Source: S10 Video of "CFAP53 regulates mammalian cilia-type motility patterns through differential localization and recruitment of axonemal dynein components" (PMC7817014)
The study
The authors compare different types of motile cilia in mice (single cilia of the embryonic node, multiple cilia of the trachea and of the ependymal lining of the brain ventricles) and ask how ciliary proteins, including the outer-arm dynein motors, contribute to their motility. They use knockout mice, protein localization, electron microscopy and high-speed filming.

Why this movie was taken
It is part of the description of mice lacking DNAH9, an axonemal outer-arm dynein heavy chain (CRISPR-Cas9 deletion of exon 30). It shows ependymal cilia of the brain ventricle from a Dnah9-/- mouse; S9 Video is the wild-type counterpart. Single greyscale panel with no fluorescent marker. The methods describe brain tissue collected in high-glucose DMEM and cilia filmed at 25°C with a high-speed CMOS camera. The caption gives recording at 200 frames per second and playback at 20 (the methods say 500 for ependymal cilia, so the rate is slightly unsure). The file has 100 frames, about 0.5 s if none were dropped at 200 per second. No scale bar or clock is visible in the supplied frames.

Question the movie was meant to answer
What is the motility of brain ventricle cilia without DNAH9, and how does it compare with wild type?

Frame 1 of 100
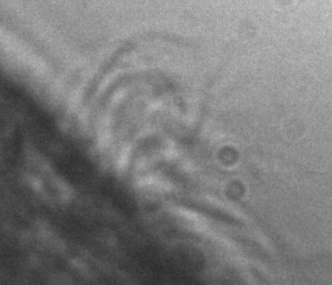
Ependymal cells line the brain ventricle, and each mature cell bears a tuft of motile cilia that sweep cerebrospinal fluid along the wall. Here the tissue, the dark mass seen edge-on, sits in culture medium instead, and the unstained cilia show only by refracting light. Each motile cilium normally contains a 9+2 axoneme, in which dynein arms walk along neighbouring doublet microtubules; regulated sliding on alternating sides bends the shaft into an effective stroke and a recovery stroke. Outer arms mainly supply power and beat frequency, while inner arms shape the bend. DNAH9 is one outer-arm heavy chain; in airway cilia it occupies the distal part of the axoneme, with DNAH11 proximally (PMC9210797). The test is whether ependymal cilia need DNAH9 or whether the remaining motors suffice.

Without DNAH9, these cells have still built long cilia. Several arch away from the surface and curl over at their outer ends, while others farther along the wall lie lower, almost along the epithelium. These differing postures could be different phases of a beat, but stalled cilia can also be curved, so one frame cannot establish motility. The round bodies beside the tuft recur in the wild-type movie with the same spacing, the field merely rotated, so they are marks in the optical path and cannot report fluid movement.

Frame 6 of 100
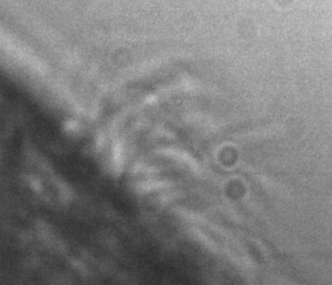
The ependymal cilia are beating without DNAH9. Over five frame intervals, about 25 ms if filmed at 200 per second, the outermost arched cilia swing over and down along the wall, toward the side with the round marks, while the epithelium beneath stays put. By the end, some shafts reach out past the two marks, and the low bundle farther along the wall has also changed shape. Bends that change this quickly, with the tissue still, point to active sliding in the axoneme rather than drift, so the remaining dyneins can drive a beat. These are probably the inner arms plus outer arms still containing DNAH5, perhaps with DNAH11 as partner, but the movie cannot identify them. With overlapping cilia and only part of a cycle, I cannot yet call this the effective stroke or judge its frequency.

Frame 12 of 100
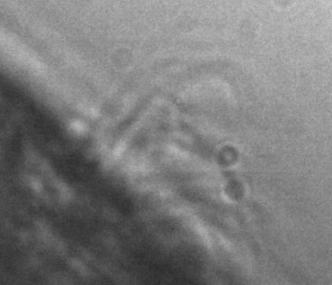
The Dnah9-/- tuft keeps sweeping the same way along the wall while its axonemes change curvature, which takes coordinated dynein activity beyond mere twitching. Across six frame intervals, about 30 ms at 200 per second, the steep inner limbs of the arches continue to shift toward the round marks. The outermost cilia open into a broader arch that then holds roughly the same reach. Beneath them, a bundle that leaves the epithelium in a tight curve straightens near its base over the last two or three frames, so its sharpest bend sits farther out.

A bend travelling from base to tip would explain this, as sliding switches off behind the bend and on ahead of it, though overlapping cilia passing in turn could mimic it. The shared direction suggests that much of this side of the tuft is in one phase, perhaps the effective stroke; a recovery stroke should carry the inner limbs back. No full cycle can yet be followed in one cilium, so frequency, where loss of outer-arm power might show, remains open.

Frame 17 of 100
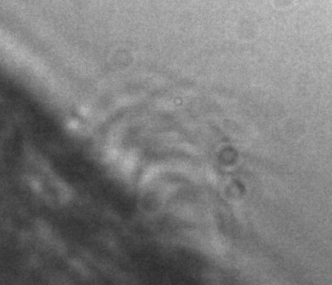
The Dnah9-/- tuft finishes its sweep toward the round marks and begins to turn back, so the mutant axonemes can switch bend direction as well as bend. For the first three intervals the inner limbs of the arches still advance; in the last two they stall and start to withdraw. Meanwhile the fairly straight basal bundle gives way within one frame to bowed shafts pointing toward the marks, the outer arch sinks toward the epithelium, and cilia lower in the tuft end as a tight arch close to the wall. Switching probably passes active sliding to doublets on the opposite side of the axoneme.

The continuous sweep since the first frame is plausibly an effective stroke and this turn the start of recovery, but the shafts remain strongly bowed and flow direction is unknown, so the labels could be reversed. Overlapping cilia pass through similar shapes in turn, so a repeated shape here is not a completed cycle and gives no beat rate.

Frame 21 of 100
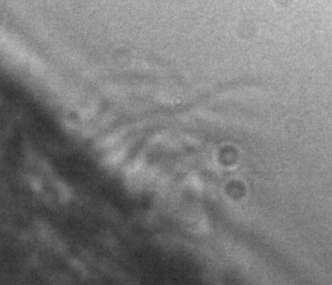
The Dnah9-/- tuft now moves back along the wall at its inner limbs, while the outer ends of other cilia are still reaching out into the medium. Over the first two intervals the tight arch low in the tuft narrows and breaks up, and a bundle comes to lie along the epithelium. During the second and third intervals a slender distal segment stretches well beyond the round marks. By the last, one path seems to run from the flattened outer arch through an opposite curve into this segment, as if one axoneme carried two bends, though two crossing cilia could look the same.

A base that turns back while the tip is still travelling is what a bend moving along the shaft should produce, but the base and tip here cannot be tied to one cilium. If DNAH9 is mainly distal here, as in airway cilia, the extending outer segments show that this region can still change shape without it. Local motors may drive this, or it may be partly elastic recoil and pull from the active proximal shaft.

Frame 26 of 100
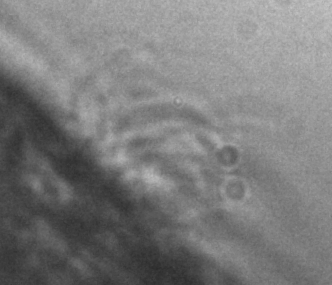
The Dnah9-/- cilia draw back along the wall in a bent posture, as expected early in a recovery stroke, and briefly line up. The distal segment that reached into the medium sinks over two frames and is lost by the third, while a nearly flat bundle appears closer to the wall. Over the last two frames this bundle bows into an arch, its outer end curling down toward the upper round mark, with shorter shafts nested beneath. Throughout, the inner limbs keep moving away from the marks. Growing curvature in the outer half while the base withdraws fits a bend moving tipward, although lost tips may also have moved out of focus.

Nested shafts suggest nearby cilia at similar phases, perhaps coupled through the fluid. Midway, a second outer arch converges on the extended segment, so crossing cilia now seem as likely as a double-bent axoneme. The tuft is still partway through its first observed return, so no rate can be given.

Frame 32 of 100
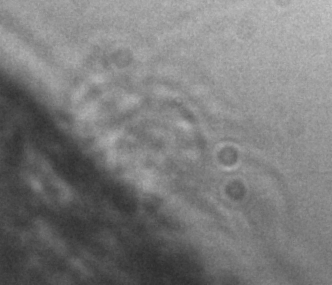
The arch that was just forming tightens as the Dnah9-/- tuft continues its return, with bases withdrawing while outer ends still point toward the round marks. Over the first three intervals the flat bundle rounds into a near semicircle. Its outer limb then steepens and draws back from the upper mark, and by the last frame the arch is breaking up. A high bend carried backward like this is typical of a recovery stroke, in which the shaft stays folded, and suggests continued dynein-driven sliding, though cilia crossing one another could contribute.

As the arch narrows, a slender curved shaft appears beyond the round marks, its outer end bent toward the wall. It is probably another cilium late in its wallward swing, so different phases stand side by side in the tuft.

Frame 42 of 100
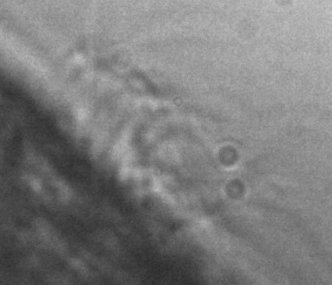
One slender Dnah9-/- cilium, or a small bundle, can now be followed through a long sweep, while the tuft behind it continues its return. Over the first three intervals the curved shaft beyond the round marks carries its outer end farther along the wall. It then sinks toward the epithelium and lies nearly along it by the seventh, about 35 ms at 200 frames per second. This wide reach supports calling the wallward swing the effective stroke, although the shaft is curved and flow remains unmeasured.

Meanwhile the tight arch breaks up and a lower one replaces it. In the last three intervals, shafts rise steeply near their bases and curve over toward the round marks, forming nested hooks, and these steep limbs move steadily away from the marks. The hooks are probably recovering cilia whose bases have swung back ahead of their tips, with neighbours at similar phases. Opposite movement on the two sides of the tuft shows that cilia along the wall are far apart in their cycles.

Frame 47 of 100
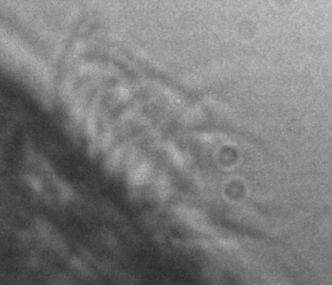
The Dnah9-/- tuft spreads across several phases of the beat, with its far side nearing the end of the return. The nested hooks blur and break up within two intervals, and a slender segment then reaches out over the upper round mark. One frame before the end, this segment traces back into the tuft beneath the outer arch, favouring crossing cilia over a double-bent axoneme. By the last frame it extends past the mark, probably as dynein-driven sliding carries a proximal bend toward the tip.

Meanwhile a low bundle lies extended along the wall, as at the end of the proposed effective stroke. At the opposite edge of the tuft, a steep shaft appears in the last frame, perhaps fully recovered and poised for that stroke, or newly in focus. Most inner limbs are still withdrawing, so the cycle begun at the start of the film has not yet closed and the beat rate remains unknown.

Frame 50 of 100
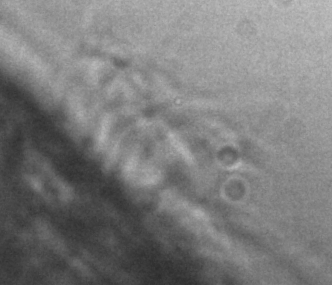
The Dnah9-/- tuft sends outer shafts toward the wall on one side while deeper cilia form a new arch. In the first interval, the steep shaft at the tuft's far edge lines up with the outer arch, as if one cilium rose from the epithelium and bent over. One interval later that outline is gone and the arch sits flatter, so the shaft was probably starting its stroke, though it may also have left focus. The slender segment over the upper round mark drops past it within two to three frames, about 10-15 ms at 200 per second.

Below, shafts rise from the wall and curve into a long, fairly straight outer limb that persists through the last two intervals. This probably reflects bends near the base, with the outer shaft carried along. Meanwhile, a faint segment reaches into the medium farther out, so phases remain staggered. Arches like this have formed repeatedly within one slow return of the tuft, probably as successive cilia pass through the same posture, so counting them does not measure the beat.

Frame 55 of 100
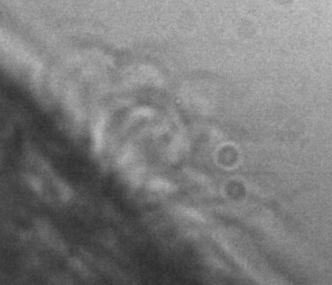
The curvature in the deeper Dnah9-/- cilia spreads into their outer halves, so the arch with the long, fairly straight limb becomes a nearly closed curl. The limb shortens over the first two intervals, nested rounded shafts replace it by the third, and the curl then broadens slightly and persists. This suggests that the bend is moving tipward through dynein-driven sliding, though a different set of cilia coming into register, or tilting through focus, could look similar. If DNAH9 is normally distal here, its absence does not prevent strong outer bending.

The inner limbs are still drawing away from the round marks, so the curled cilia are probably late in recovery. Staggering persists: faint outer segments reaching past the upper mark sink toward the wall, a low bundle lies extended along the epithelium, and by the end a new shallow arch appears farther out in the medium.

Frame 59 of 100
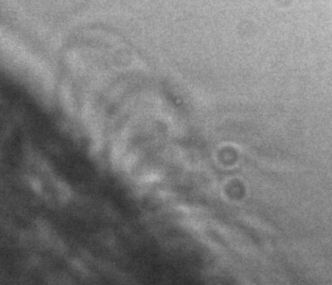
The tight curl in the Dnah9-/- tuft loosens while cilia on the side away from the round marks complete their return and form an arch of their own. The curl keeps its strongly bent rim for one interval. It then loosens, and by the fourth frame broad arches replace it, one spanning much of the tuft. Its bend is probably relaxing, or moving outward, as dynein-driven sliding shifts along these axonemes, although broader cilia coming into focus would look similar.

The new arch at the far edge rounds up over the last two intervals, about 10 ms at 200 frames per second, just as the backward movement of the inner limbs slows to a stop. That return has lasted about 43 frames, some 215 ms at 200 frames per second, much longer than any single arch. Meanwhile, extended shafts beside the lower round mark settle slightly toward the wall. Arched and extended cilia therefore sit side by side along the epithelium. This would fit metachronal coordination, in which fluid coupling helps neighbours beat in sequence, but no wave can be followed from cell to cell.

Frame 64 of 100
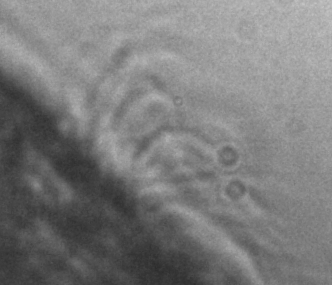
The Dnah9-/- tuft starts a second sweep toward the round marks, closing its first visible beat cycle. The arch at the far edge advances over five intervals, about 25 ms at 200 frames per second, its limb straightening midway, and the inner limbs move roughly twice as fast as they withdrew. Faster movement this way supports calling it the effective stroke, with dynein-driven bending swinging the shafts, though flow is still unmeasured. The nested arches now resemble those of the opening frames, so one cycle takes about 60 frames: near 300 ms, or 3-3.5 Hz at 200 frames per second, and about 8 Hz if the rate was 500.

Ahead of the advancing arch the central curl tightens for one frame and breaks up by the third interval. Nearer the round marks, oblique shafts then bow over into a low arch that reaches the upper mark by the last frame, as expected if a fresh proximal bend grows outward. Beyond them, other shafts lie flat along the epithelium. The three staggered arches suggest metachronal coordination, but no wave is followed through a full cycle.

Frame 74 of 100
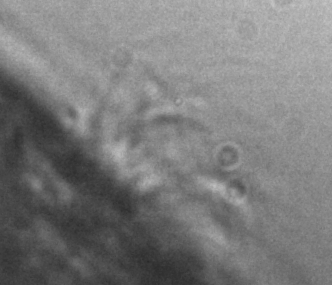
The outer cilia of the Dnah9-/- tuft extend high over the medium and swing toward the wall as its bases continue the sweep toward the round marks. The staggered arches break up within two intervals. A slender segment then projects steeply from the top of the tuft and leans over as it extends; by the seventh interval, about 35 ms at 200 frames per second, a long, faint shaft lies far out over the medium. If this is one cilium, it is unrolling through its effective stroke with the tip following the base, although successive neighbours could look the same.

Deeper cilia meanwhile raise a broad arch that sinks and shortens over the last three intervals, probably as other shafts begin bending. A bundle also crosses in front of the lower round mark in the last frame. The basal movement slows through this interval, as it did at the end of the first sweep. The staggering persists, and no single cilium gives a full period.

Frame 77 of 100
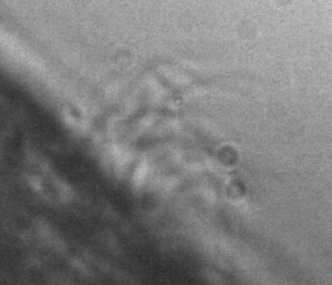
The outermost Dnah9-/- cilia stay extended over the medium while deeper ones move from one arch to the next. The broad arch fades over the first two intervals, and by the third a lower one replaces it, its outer limb reaching the upper round mark. This is probably a fresh set of bends, powered by the remaining dyneins, although the old arch sinking could contribute.

Farther out, a long shaft curves over the top of the tuft two intervals in, with a second extended below it. By the last frame one shaft remains at an intermediate height. The upper one has probably begun its wallward swing, but the lower one lifting would look similar. Two such shafts at once weaken my reading of the earlier extended shaft as one cilium.

The tuft now resembles its state about 58 frames earlier, near the end of the first sweep toward the marks, which supports a cycle of roughly 60 frames, near 300 ms at 200 frames per second.

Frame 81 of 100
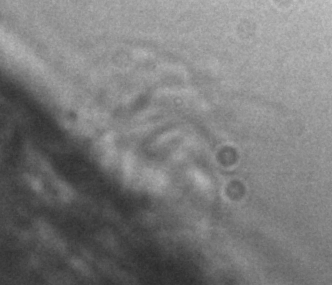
The Dnah9-/- tuft reaches the end of its second sweep and turns back, as its deeper cilia come into near register and curl tightly. After one interval two arches stand one above the other, and a steeper limb then appears beside the lower round mark. These separate layers suggest that the low arch was a distinct set of cilia rather than the older arch sinking. Over the last two intervals, about 10 ms at 200 frames per second, the inner layers give way to a rounded curl, probably through fresh dynein-driven bends moving outward, although different shafts entering focus could contribute. The inner limbs stop advancing and begin to withdraw at the same time, as expected when sliding switches sides.

Far beyond the upper round mark, a faint distal segment sinks gradually and ends curved toward the wall. This fits tips completing the proposed effective stroke after the bases have turned, while broad arches still span the top of the tuft.

The second sweep lasted about 20 frames against some 43 for the preceding return, so the effective stroke takes roughly a third of the cycle.

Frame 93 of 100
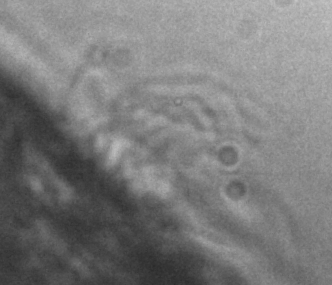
The deeper Dnah9-/- cilia open their tight curl into broad arches as they begin another return, the clearest sign yet that many shafts in the tuft can bend together. The curl is lost within two intervals. By the sixth, two or three nested arches span the tuft, and by the tenth, about 50 ms if filmed at 200 frames per second, one large, sharp arch reaches over the upper round mark while its inner limb draws back along the wall. This probably combines bends travelling tipward through dynein-driven sliding with neighbours at similar phases, though other shafts entering focus could add to it. Two intervals later the alignment breaks into shorter segments.

The near-register is local. Meanwhile a long shaft arcs beyond the lower round mark and advances along the wall, as in the proposed effective stroke, while a steep hook sharpens at the tuft's far edge. That order still suits metachronal coordination.

The broad arches and the long shaft beyond the marks both appeared together about 60 frames earlier, so the tuft is repeating the same sequence of postures without DNAH9.

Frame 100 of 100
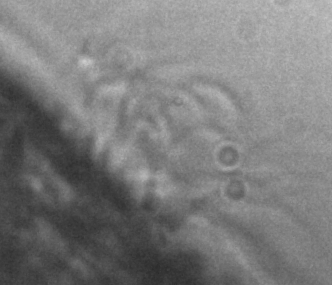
The Dnah9-/- tuft is still beating as the recording ends, partway through its second return. Its broad arches re-form over the first two intervals, so the break-up was brief, and a rounded arch rises beneath them. By the fourth to fifth interval, steep limbs stand close to the epithelium on the side away from the round marks and continue to withdraw. They then separate into several upright shafts, with a small hook among them. These are probably cilia whose bases have recovered ahead of their tips, though other shafts entering focus could contribute. The long shaft beyond the lower round mark sinks toward the wall within two to four intervals, completing its proposed effective stroke.

The film covers about one and two-thirds cycles of roughly 60 frames each, near 3.4 Hz at 200 frames per second.

Overall, ependymal cilia can bend, reverse and beat repeatedly without DNAH9, so the remaining dyneins suffice for motility. The wild-type counterpart repeats its postures somewhat sooner, about every 48 frames, but one tuft per genotype and at most two cycles each cannot establish slowing, and any effect on flow would need direct measurement.

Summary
Ependymal cilia move cerebrospinal fluid by bending: dynein arms slide neighbouring axonemal doublets, and activity alternating between sides produces effective and recovery strokes. In this Dnah9-/- tissue the cilia beat from start to finish while the epithelium stayed still. Assuming 200 frames per second, the bases on the far side of the tuft swept along the wall until about 75 ms (frame 16), drew back in curled arches and hooks until about 290 ms (frame 59), swept forward again until about 390 ms (frame 79), and were returning when the film ended at 495 ms (frame 100). The forward sweep took about 20 frames and the return about 43; the faster one is probably the effective stroke. One slender shaft or bundle finished a long swing to the wall near 190 ms (frame 39), and others extended far over the medium near 350 ms (frame 71). Many shafts briefly aligned in broad arches around 430–450 ms. The whole set of postures recurred after about 60 frames, roughly 3.4 Hz. Arches also formed every 8–14 frames, but these were probably successive cilia passing through similar shapes, not beats. Remaining outer- and inner-arm dyneins probably drive the beat; the movie cannot identify them.

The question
The movie shows clearly that these ventricle cilia remain motile without DNAH9: they bend, reverse and repeat a two-phase beat (forward in frames 1–15 and 59–79, back in frames 16–58 and 80–100), with strong bending in their outer parts (frames 50–55 and 77–81). DNAH9 is therefore not essential for ependymal beating. The wild-type S9 Video also beats throughout, and its postures recur after about 48 frames, so in both genotypes the tuft cycles at a similar pace, the mutant about a fifth lower in frequency. This compares one tuft each over at most two cycles, seen at different angles, so it does not establish a difference, and waveform could not be matched. Absolute rates depend on the recording: at 200 frames per second they are about 3.4 Hz (mutant) and 4.2 Hz (wild type); at 500, about 8 and 10 Hz. The latter is closer to the 10.7 Hz reported for wild-type mouse ependyma at ambient temperature (PMC3555703), although another study found about 22 Hz (PMC9178357). Power, stroke width and flow remain untested.

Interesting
1. The outer parts of the cilia bend sharply without DNAH9 (frames 50–55 and 77–81). Other dyneins may power this region, or proximal motors may bend it indirectly. I am confident of the bending, not the cause. Staining for DNAH5, DNAH9 and DNAH11 along wild-type and mutant cilia, with electron tomography of distal outer arms, would test this.

2. Cilia in different phases sit side by side: around frames 33–50, shafts on one side of the tuft draw back while those on the other swing to the wall, and many align briefly in frames 85–91. This could be metachronal coordination through fluid coupling, which would mean that the coupling survives DNAH9 loss. My confidence is moderate to low, since no wave was followed from cell to cell. High-speed filming from above, with phase maps at different viscosities, would test it.

3. The mutant cycle (about 60 frames) is longer than the wild-type one (about 48). Losing part of the outer-arm power could slow the beat modestly, as reported for nasal cilia in another Dnah9-deficient mouse (PMC9210797), but variation between tufts, temperature or an unequal frame rate explains it as well. My confidence that it reflects DNAH9 is low. Measuring many tufts per genotype at a verified frame rate and temperature would decide.

